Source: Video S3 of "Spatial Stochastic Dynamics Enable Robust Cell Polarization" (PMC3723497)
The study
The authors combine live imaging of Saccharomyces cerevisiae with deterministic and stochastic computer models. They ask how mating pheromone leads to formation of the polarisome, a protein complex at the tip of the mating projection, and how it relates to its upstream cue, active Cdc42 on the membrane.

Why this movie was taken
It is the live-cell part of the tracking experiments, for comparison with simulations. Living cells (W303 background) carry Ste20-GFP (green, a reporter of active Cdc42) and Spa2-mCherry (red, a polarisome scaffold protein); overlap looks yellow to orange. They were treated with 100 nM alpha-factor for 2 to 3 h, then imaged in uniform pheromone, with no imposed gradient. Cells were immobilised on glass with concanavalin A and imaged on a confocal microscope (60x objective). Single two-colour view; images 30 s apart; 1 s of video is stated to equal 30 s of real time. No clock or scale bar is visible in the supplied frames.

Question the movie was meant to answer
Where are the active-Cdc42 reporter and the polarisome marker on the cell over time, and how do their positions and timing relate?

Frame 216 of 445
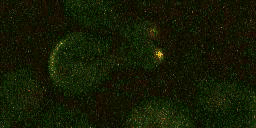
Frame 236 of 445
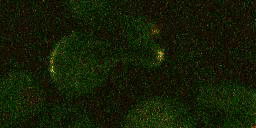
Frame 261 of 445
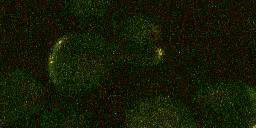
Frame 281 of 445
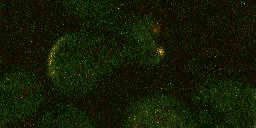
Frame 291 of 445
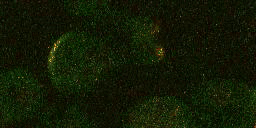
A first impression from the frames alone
Several short-lived Spa2 foci precede one lasting polarisome. Seen: Spa2 joins the Ste20 arc as beads and separate clusters whose strongest position changes between images (about 227, 252, 277, 302), then one thick patch appears by 327-336 and stays. Ste20 outlasts each Spa2 arrangement. Inference: polarisomes nucleate at several points in one Cdc42 domain and dissolve until actin-based feedback sustains one. The long search and late consolidation suggest a threshold. Individual beads are close to noise and compression, but the change from a band to one patch is robust.

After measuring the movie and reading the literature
Polarisome explores, then settles, at new site
In the one yeast cell filmed making a second mating projection, the growth-organising scaffold Spa2 is first spread along an arc whose brightest place keeps changing, then gathers into one lasting patch; the source paper already states and plots this.

In uniform pheromone, one yeast cell builds a second mating projection on the far side of its body while its first tip fades. The first reader saw Spa2, the polarisome scaffold, form several short-lived foci on the new arc before one lasting patch.

Everything here rests on 1 cell, 1 event, 1 plane: 88 real images, each repeated about five times.

First, what went against the finding. Images with two or more Spa2 peaks are 4 of 22, as noise predicts; the count would have detected frequent strong pairs, though not weak ones. Six of nine hot-spot episodes last a single image. The excess variance disappears if noise is doubled, and resemblance between adjacent images is also raised in the late patch, so neither is good evidence for a search. That Ste20 outlasts each Spa2 arrangement cannot be tested, because red and green share fine structure in this video.

What stands, in 1 of 1 cell: Spa2 is a band whose brightest place wanders about twice as far as noise predicts, at every noise level tried, and then becomes one fixed patch that does not wander. Its share in the eventual core rises from about one third to 0.65, and single-image width falls from 50 to 22 degrees. The reading 'exploration, then consolidation' is therefore supported. 'Several polarisomes nucleate and dissolve' is not distinguished from one wandering focus.

Causes are untested. Actin feedback is the authors' model; a threshold is inference. Arc Spa2 is roughly level during consolidation, but a neighbouring spot fades strongly, so bleaching could hide recruitment. Narrowing of the Ste20 arc, release from the old tip and out-of-plane motion remain open.

No other movie I opened is a live repeat. Live Video S7 (mislabelled as simulation in my first draft) keeps one peak; the live spa2-delete movie shows an unsettled band over about five minutes; simulated Video S4 shows weak spots, then one dominant focus.

The paper already reports this: citing this video, it says the polarisome 'explores the new region before it becomes more tightly localized', and Fig S11 plots scattered Spa2 islands followed by one band from about 2000 s. Figs 4, 5, S9, S10 and S13 were also viewed. Later work describes the same two stages for Spa2 in mating cells as indecisive and committed. What remains new is a noise test and a few numbers from one cell: a correct rediscovery of low interest.

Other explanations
(1) One wandering focus on a diffuse arc. For: no excess of two-peak images. Against: strongest spot goes +50, about 0, -28 degrees over a few images. Not separable from serial clusters at 30 s; both fit 'exploration'.
(2) Noise or compression on a smooth arc. For: variance excess goes at noise x2; 6 of 9 episodes are single images. Against: peak wander survives noise x2.5. About 10% for the whole effect; likely for single beads.
(3) Focus or rotation moving a 3D patch through one plane. Untested, no z-stack. About 10%.
(4) Release of Spa2 from the old tip. Old-tip signal fell from about 14,800 to 2,300-2,700, mostly before consolidation; bleaching confounds it. Open as a contributor.
(5) Narrowing of the Cdc42 domain focuses Spa2. Green narrows too; order not resolvable. Open as a cause.

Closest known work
Nearest: PMC3723497 (source, opened): same movie, same statement, same kymograph. Left as new: only a noise test and rough numbers, from 1 cell.
PMC6818790 (opened at passages): indecisive phase with fluctuating, relocating Bem1 clusters, same two stages for Spa2, then commitment. Differs: mating partners present, first polarisation, 2-min imaging.
PMC9027094 (opened at passages): clusters appear, move, disappear before commitment; tracks Spa2.
PMC10569529 (opened at passages): models transient Cdc42 clusters; noise in the core circuit alone judged unlikely to explain them.
PMC8824340 (opened at passages): moving polarisome mini-clusters in spa2 mutants, more stationary in wild type.
PMC4728132 (abstract only): several Cdc42 clusters resolve to one.

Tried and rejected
Registration capped at 8 px, replaced. Ste20-Spa2 order at single foci: channels entangled. Red lagging green in whole-arc recruitment: half-rise images 42 vs 41, within smoothing, not claimed; this does not support a long recruitment delay. Several simultaneous foci: no excess. Variance as evidence: dropped after the noise-scale check. Lag-1 as search-specific evidence: dropped, the late patch shows it too. 'Redistribution, not recruitment': withdrawn for bleaching. Saturation: 3 or fewer pixels per image at the new site. Per-focus table in a check used some image/angle pairs one image off; not used.

